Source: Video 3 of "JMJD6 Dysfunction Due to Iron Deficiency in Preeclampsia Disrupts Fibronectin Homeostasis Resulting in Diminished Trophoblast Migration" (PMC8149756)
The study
The authors study how mesenchymal stromal cells from human placentas (pMSCs), from normal and preeclamptic pregnancies, process fibronectin and lay down extracellular matrix, and test how that matrix affects migration of HTR-8/SVneo cells, a human extravillous trophoblast line.

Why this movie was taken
It is one of a set of scratch-wound assays. pMSCs deposited matrix and were removed; HTR-8/SVneo cells were grown to confluence on this cell-free matrix and scratched with a 200 µl pipette tip. From file order, this is probably the matrix of term control pMSCs given vehicle only (95% ethanol), the partner of a movie with the lysyl hydroxylase inhibitor minoxidil; the file has no label, so the condition is not certain. Single grey transmitted-light view, no fluorescent marker, spinning disc microscope with air objective. One image every 15 min, 75 frames, about 18.5 h; elapsed time in red at top right. No scale bar.

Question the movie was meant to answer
How do the HTR-8/SVneo cells at the wound edges behave on this matrix, and how does the wound area change over time?

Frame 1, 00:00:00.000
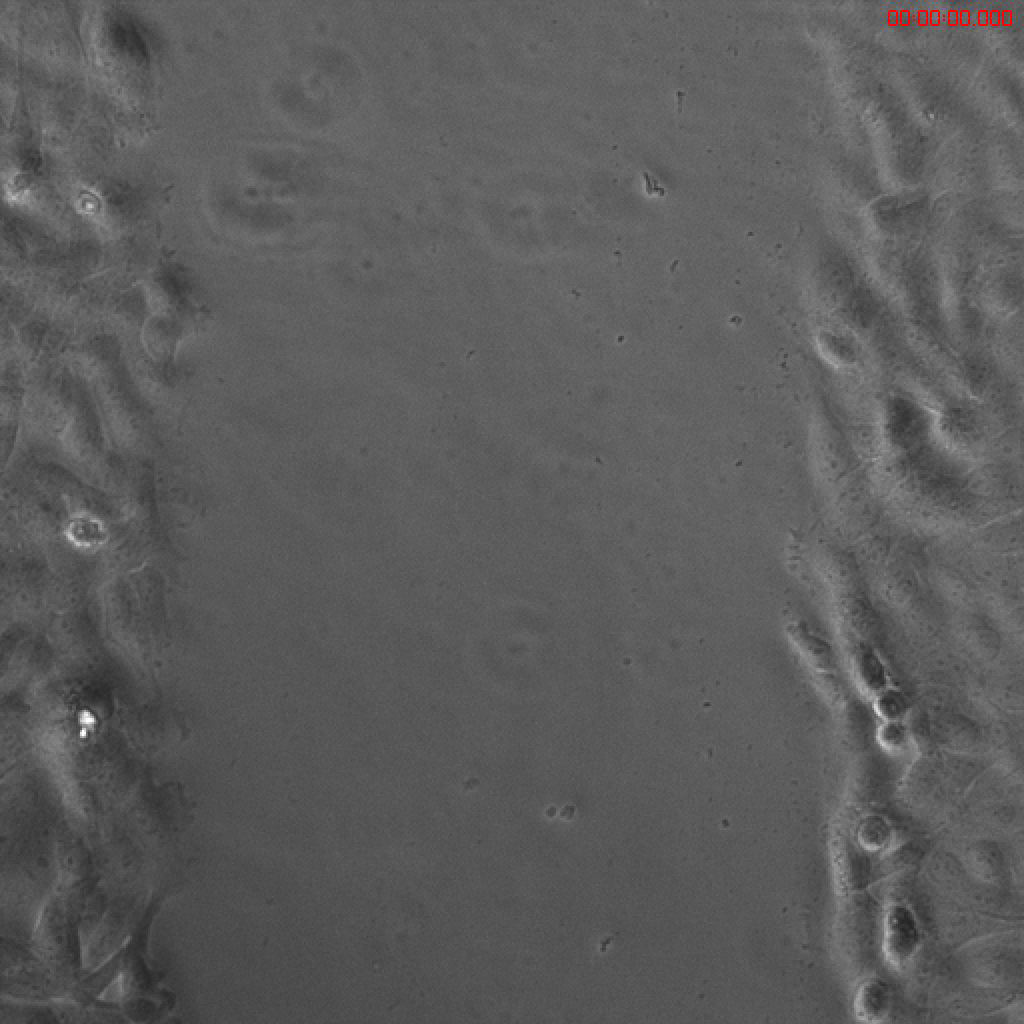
Two sheets of HTR-8/SVneo cells, a line modelling the extravillous trophoblasts that invade the uterine wall, face each other across a fresh scratch. Beneath them should lie fibronectin-rich matrix left by the removed pMSCs, although this unlabelled view cannot show it, nor how much the pipette tip scraped from the gap. Integrins link such a matrix to the actin cytoskeleton. In migrating cells generally, Rac- and Arp2/3-driven actin assembly pushes out a lamellipodium, new adhesions grip the matrix, and myosin pulls the cell body forward. Losing neighbours on one side frees a cell to polarise into open space, so the assay asks how well this matrix supports that advance.

The system is at its starting state. The gap holds no attached cells, only scattered fragments, and spans well over half the field. Behind both edges the cells are flat, elongated and crowded, many on the better-focused side lying oblique to the wound. A few rounded, refractile cells sit on or near the margins; they are probably damaged or partly detached by the scratch, though some could be mitotic. Thin, ragged cell margins fringe the opposite edge, but one frame cannot tell early protrusions from torn or retracting cytoplasm, and no broad lamellipodia clearly reach into the gap yet.

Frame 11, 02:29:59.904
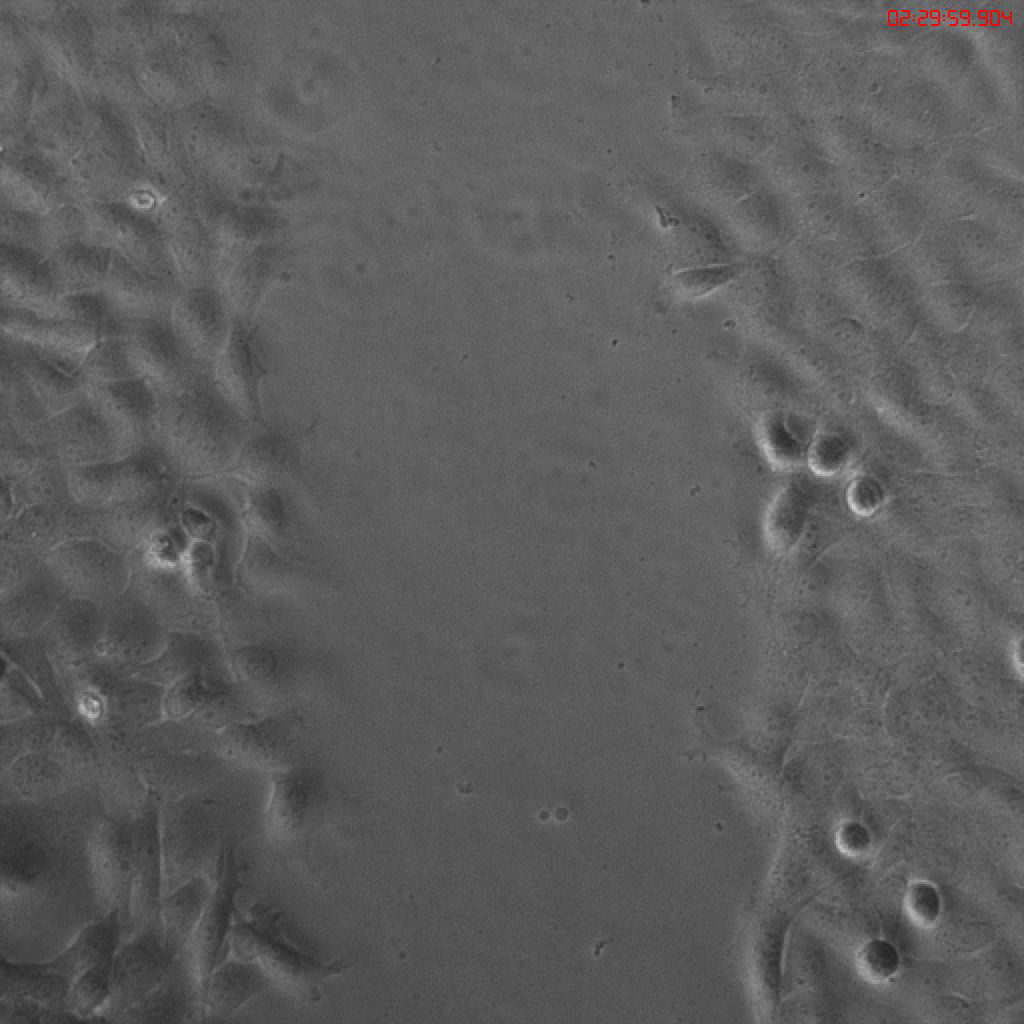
Both trophoblast sheets are now advancing, narrowing the gap by roughly a third. The cells stay packed behind each margin, so this is mainly collective movement; spreading of crowded cells may contribute. Attached cells have reached debris that lay in open wound, so the advance is not drift. The front is already uneven, with the upper part of the better-focused sheet leading and a tapered cell reaching out from the opposite sheet's lower margin. The advance is gradual, with no long initial stall, so the surface left after scratching supports adhesion and traction, presumably through integrin-anchored, actin-driven protrusion, though neither is visible.

Rounded cells turn over. Several near the better-focused margin have flattened or moved off, while others have newly rounded. On the opposite side, a cell rounded up and two smaller cells now sit in its place, suggesting division. Mitosis therefore probably explains more of the rounding than my first note suggested, although the persistently refractile bodies still look damaged or dead.

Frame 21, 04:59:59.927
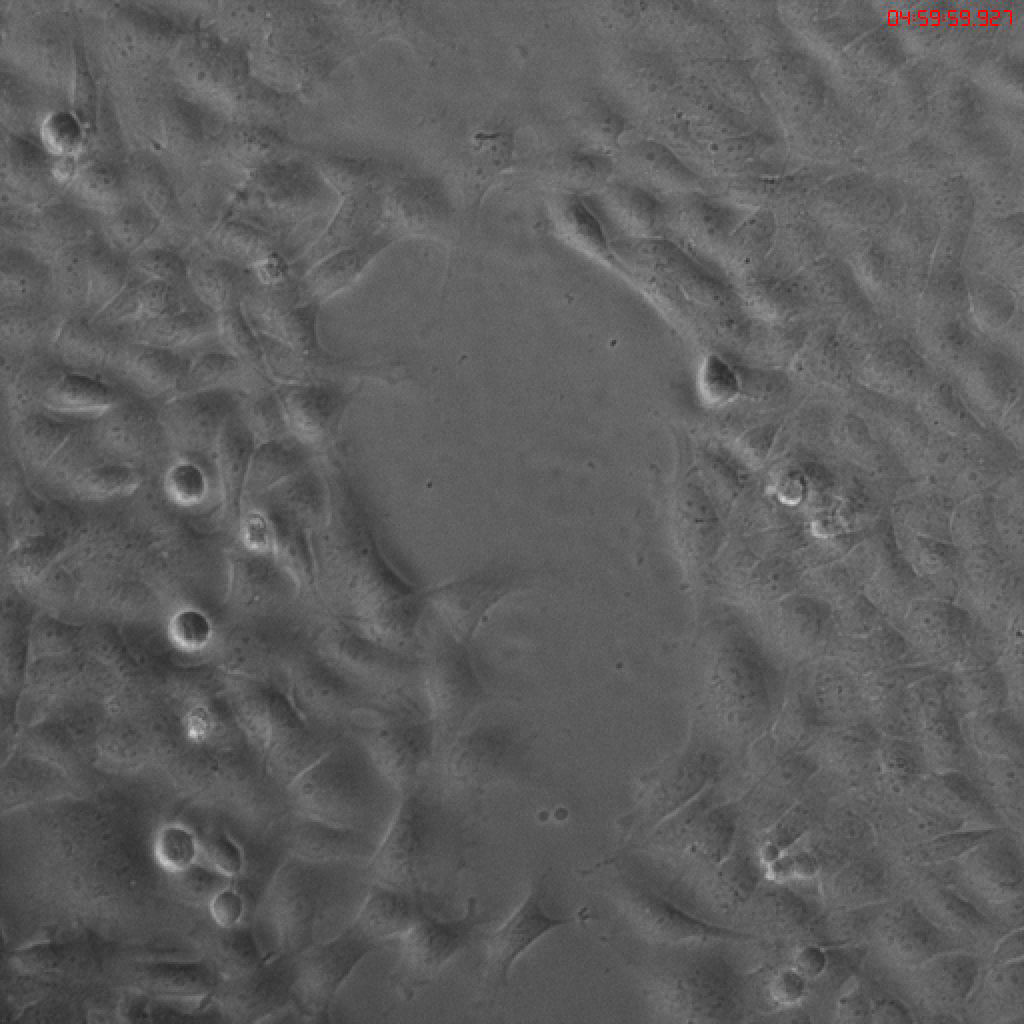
The two trophoblast sheets have begun to meet, splitting the wound into a large oval and a smaller opening beyond it. About 70% of the original gap area is now covered. The upper better-focused front kept its lead, carrying a surface particle with it, and met opposing cells. The smooth patch beyond this bridge is still open, at about 2% of the field. The opposite sheet's lower front then surged. Near its end of the wound, a multipolar cell now stretches between the fronts beside another small open patch.

Narrow processes and a fan-shaped extension reach into the gap, supporting crawling by protrusion and traction. Some cells elongate along the margin, whose concave stretches suggest tension; in other epithelia an actomyosin cable can do this, but none is visible here.

Division continues within the moving sheets: one rounded cell split and its products soon flattened, while another stayed round for about two hours before appearing paired. A third cell near the better-focused margin had been a sphere since the start, almost five hours, and broke into small lobes within the last 15 minutes. Such long rounding suggests damage or arrested mitosis ending in death. Nearby clustered cells also became small irregular bodies, so dividing and dying cells are hard to separate there. New cells this early probably add less to closure than migration.

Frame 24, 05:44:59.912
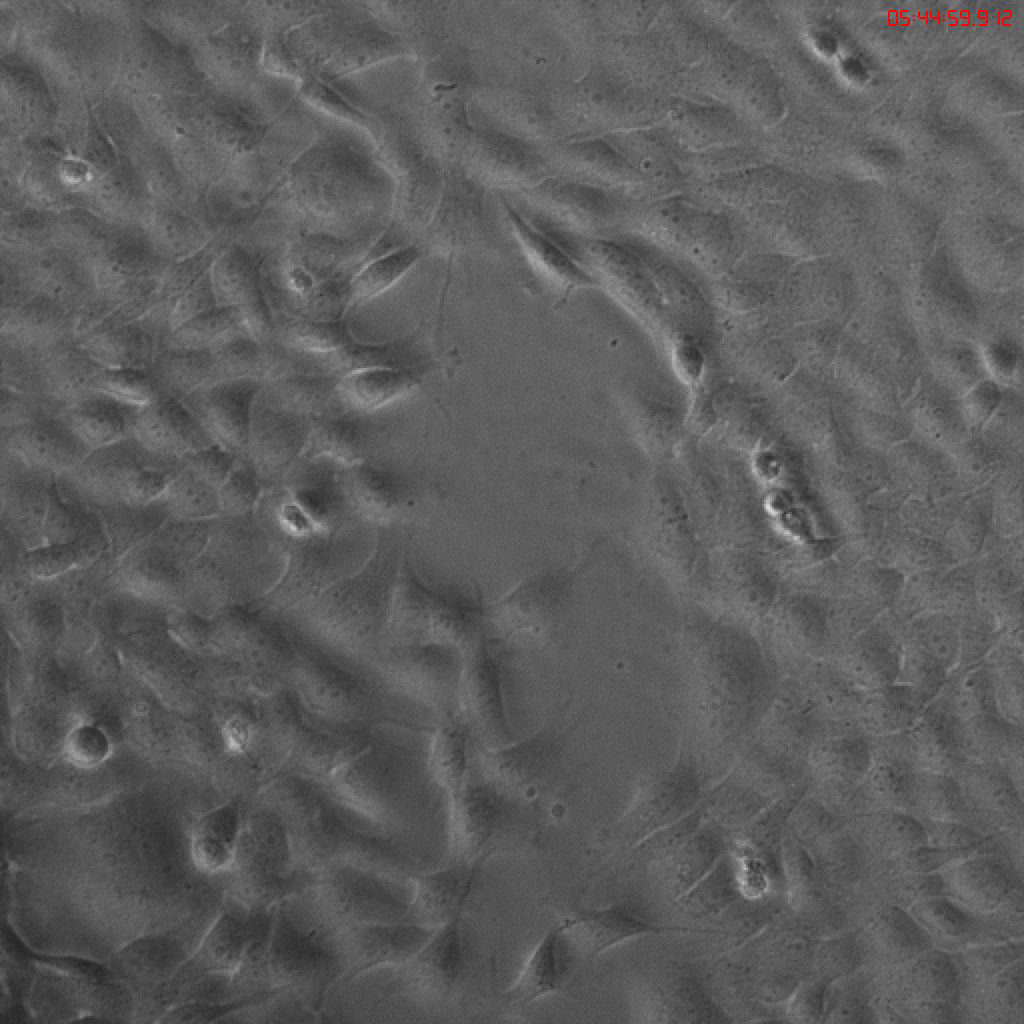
The wound keeps closing by crawling while the sheets also proliferate. The less-focused sheet makes most of the new ground along the middle of the gap. There, one cell first reached out a thin process and its body has now moved up along it, with a fresh tip ahead, consistent with protrusion, adhesion and myosin-driven traction. Lower down, its neighbours spread a broad extension toward the opposite sheet, narrowing the oval. The opening beyond the upper bridge has closed steadily from its sides and is almost covered.

Division is fast and common. Two rounded cells in the advancing sheet each became pairs within about 15 minutes, and their daughters largely flattened within the next 30, so they regained attachment quickly. A rounded cell at the opposite margin also split without leaving the edge, and paired cells appeared deeper in that sheet. Proliferation may therefore contribute more over time, although these margin shifts within 45 minutes still mainly reflect movement and spreading.

The long-rounded cell that broke into lobes has drawn together into a compact granular mass without respreading, which favours death. The refractile cluster higher in that sheet could still hold dividing or dying cells.

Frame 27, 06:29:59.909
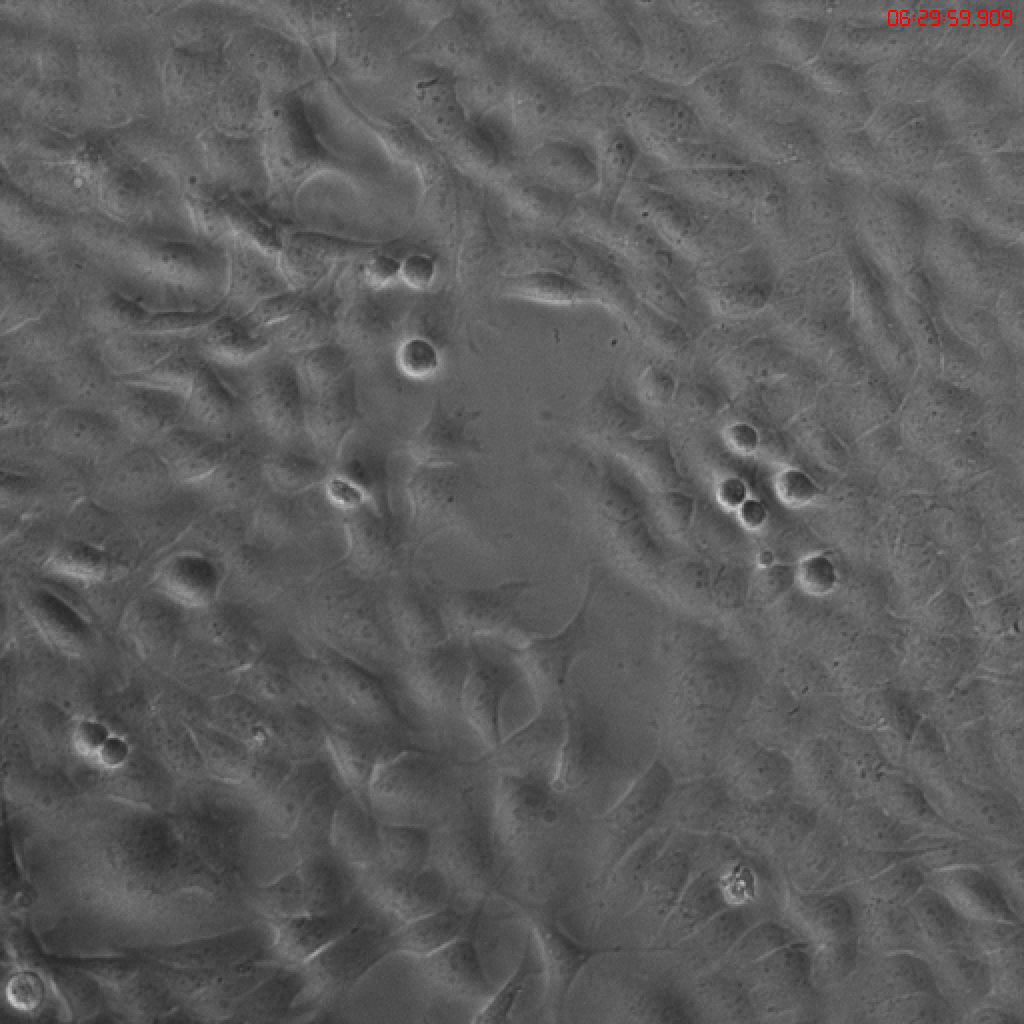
The trophoblasts keep crawling into the wound even as some edge cells temporarily give up protrusion to divide. Two spindle-shaped cells on the less-focused margin rounded in turn. The upper one was round within 15 minutes and paired by the next 15, while its neighbour is still a single sphere, probably in mitosis. In dividing cells generally, adhesions shrink and cortical tension rises, which would suspend traction. Closure does not depend on these few cells, because others bring both flanks inward. The better-focused margin has advanced almost to a particle that stayed put, and its concave edge has partly straightened. Lower down, opposing cells have pushed into the gap as thin, fan-like extensions, covering much of the former opening. About 4 to 5% of the field remains open.

A cell deep in the sheet that had been round for at least 15 minutes has also split. The refractile cluster in the opposite sheet now includes smooth spheres and a close pair, so at least some of its cells were probably dividing rather than dying. A smooth, curved-edged patch near the upper bridge could be a thin lamella or a small remaining hole.

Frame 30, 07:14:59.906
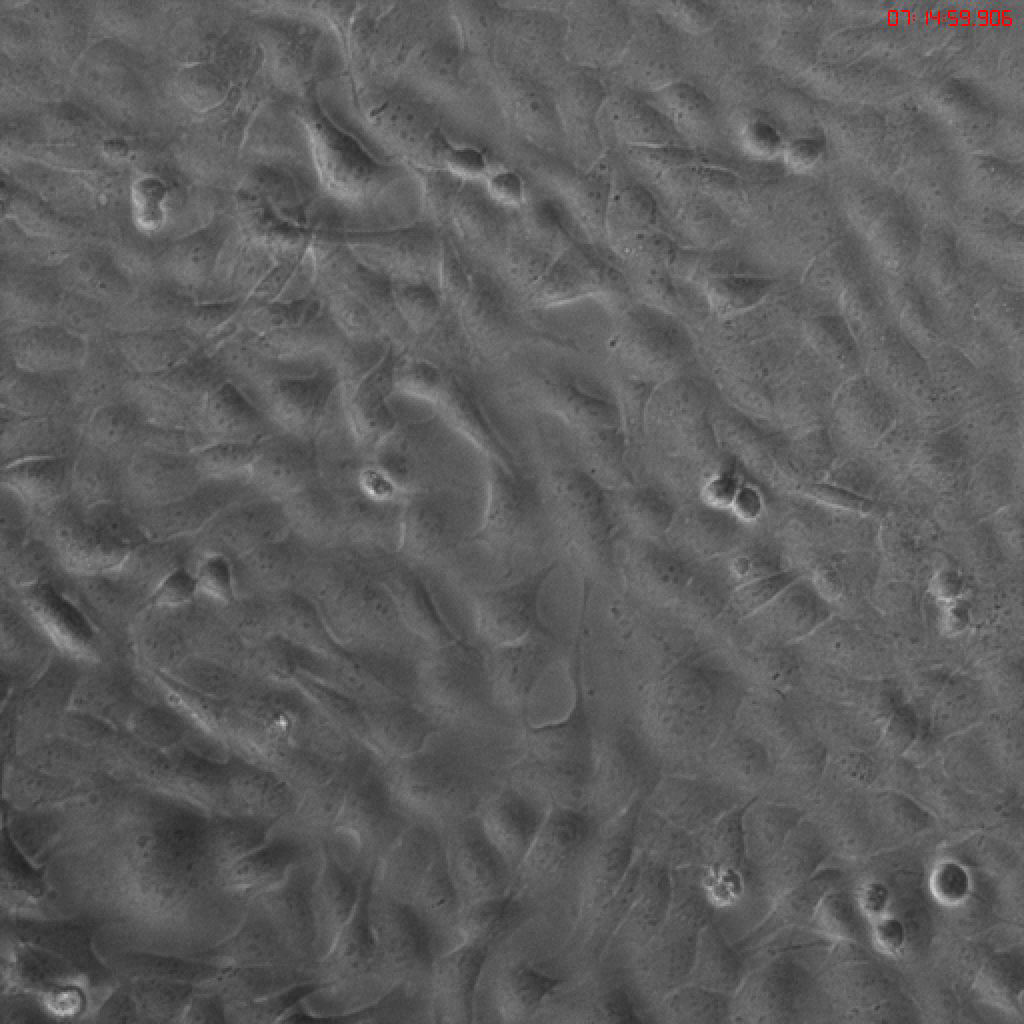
The trophoblasts have nearly sealed the wound. Both flanks crawled together across the oval within 45 minutes, leaving a few small smooth patches and slits between opposing cells, about 1% of the field. Better-focused cells now lie beyond the particle their margin was approaching, while the opposite margin spread a broad curved front against them. The smooth zone behind that front could be thin lamella or a residual hole. This rapid final phase suggests that traction remains effective until opposing cells meet; contact probably then curbs protrusion, though the junctions that would follow are not visible.

A refractile body that lay behind the less-focused margin at the start has been carried toward the wound by more than a quarter of the field's width. The sheet itself has therefore translocated, which supports collective migration over mere spreading of its edge.

Division continues in both sheets, including far from the wound. The round margin cell split within 15 minutes and its daughters flattened within the next 30, confirming mitosis. Several other cells rounded and paired, too late for their daughters to explain this closure. Most of the opposite cluster also flattened, although one pair stays round. The granular mass lower down, left by the long-rounded cell, probably is dying.

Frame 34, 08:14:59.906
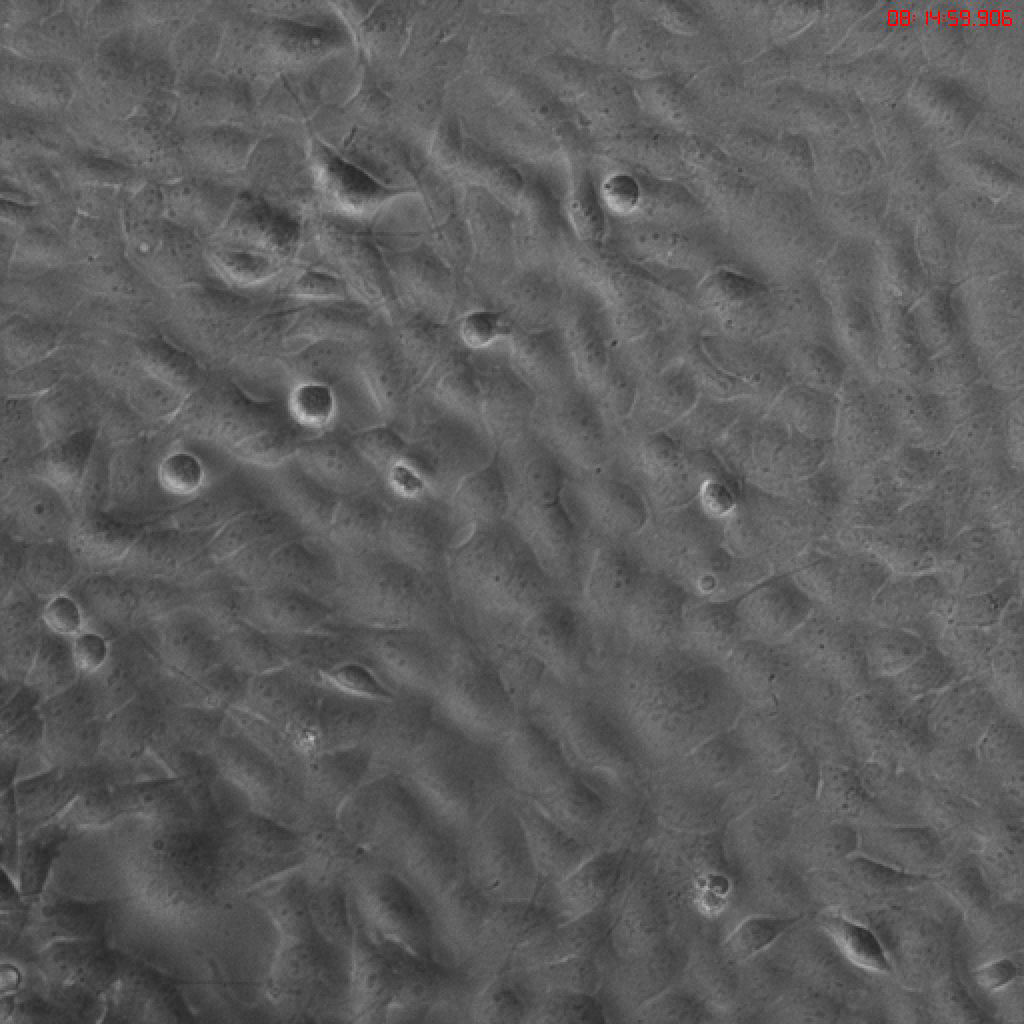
The trophoblasts complete near-continuous cover over the wound, and the tissue shifts from advancing to settling and dividing. The small openings in the lower seam shrink and vanish within about 45 minutes, while the curved front disappears as cells spread through its smooth zone, whose identity stays unresolved. Near the upper bridge, an elongated cell briefly thickens, then flattens out. With little free edge left, contact probably reduces protrusion, although cells still rearrange. A smooth area deep in the less-focused sheet is most likely one very large, very flat cell rather than a gap, since granules surround a darker, nucleus-like centre.

Closure has not stopped proliferation. One round cell split within 15 minutes and its daughters soon elongated, while a dark spindle cell rounded and became a pair. Four single round cells, several in or near the former wound, are probably in mitosis, so crowding has not yet arrested the cycle. Three small refractile or granular bodies never respread and are probably dying cells, including one left where a pair stood.

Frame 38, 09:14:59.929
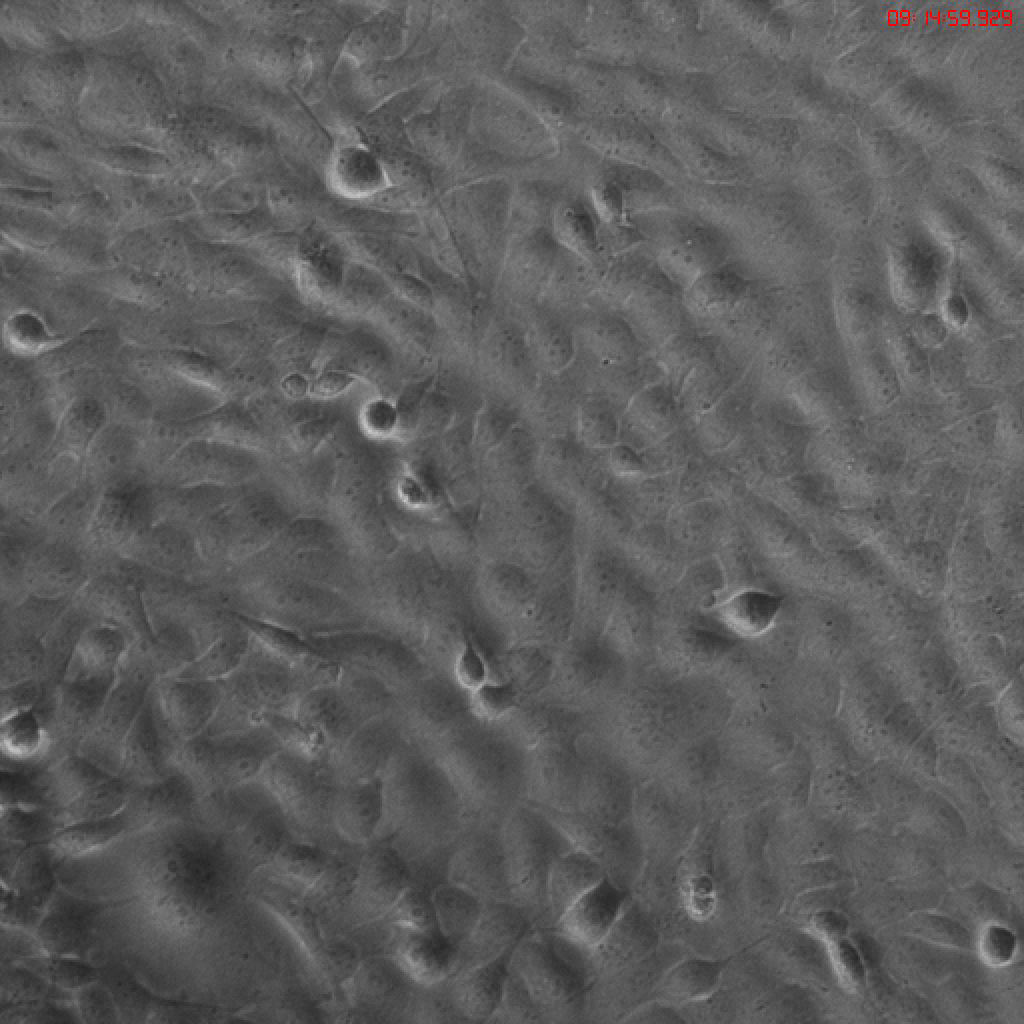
The trophoblasts now hold a closed sheet, and its main visible activity is division with local rearrangement rather than advance. No clear gap reopens along the former wound, and the smooth patch near the upper bridge loses its outline as textured cells occupy it, so contacts and adhesions probably hold under crowding.

Three of the single round cells from my last note split within 15 to 30 minutes, confirming mitosis. Two flat or spindle-shaped cells rounded, divided and began elongating within the hour. Respreading is uneven: in one pair near the former wound, one daughter stretches out while the other stays small and round. More cells round up, including one that went from elongated to spherical in about 15 minutes. The upper-bridge cell compacts more slowly and keeps thin tethers, perhaps retraction fibres, but has not divided.

Closure therefore has not visibly imposed contact inhibition of proliferation. Two granular bodies still fail to respread, consistent with death. The very flat deep cell keeps its dark centre and neither rounds nor divides.

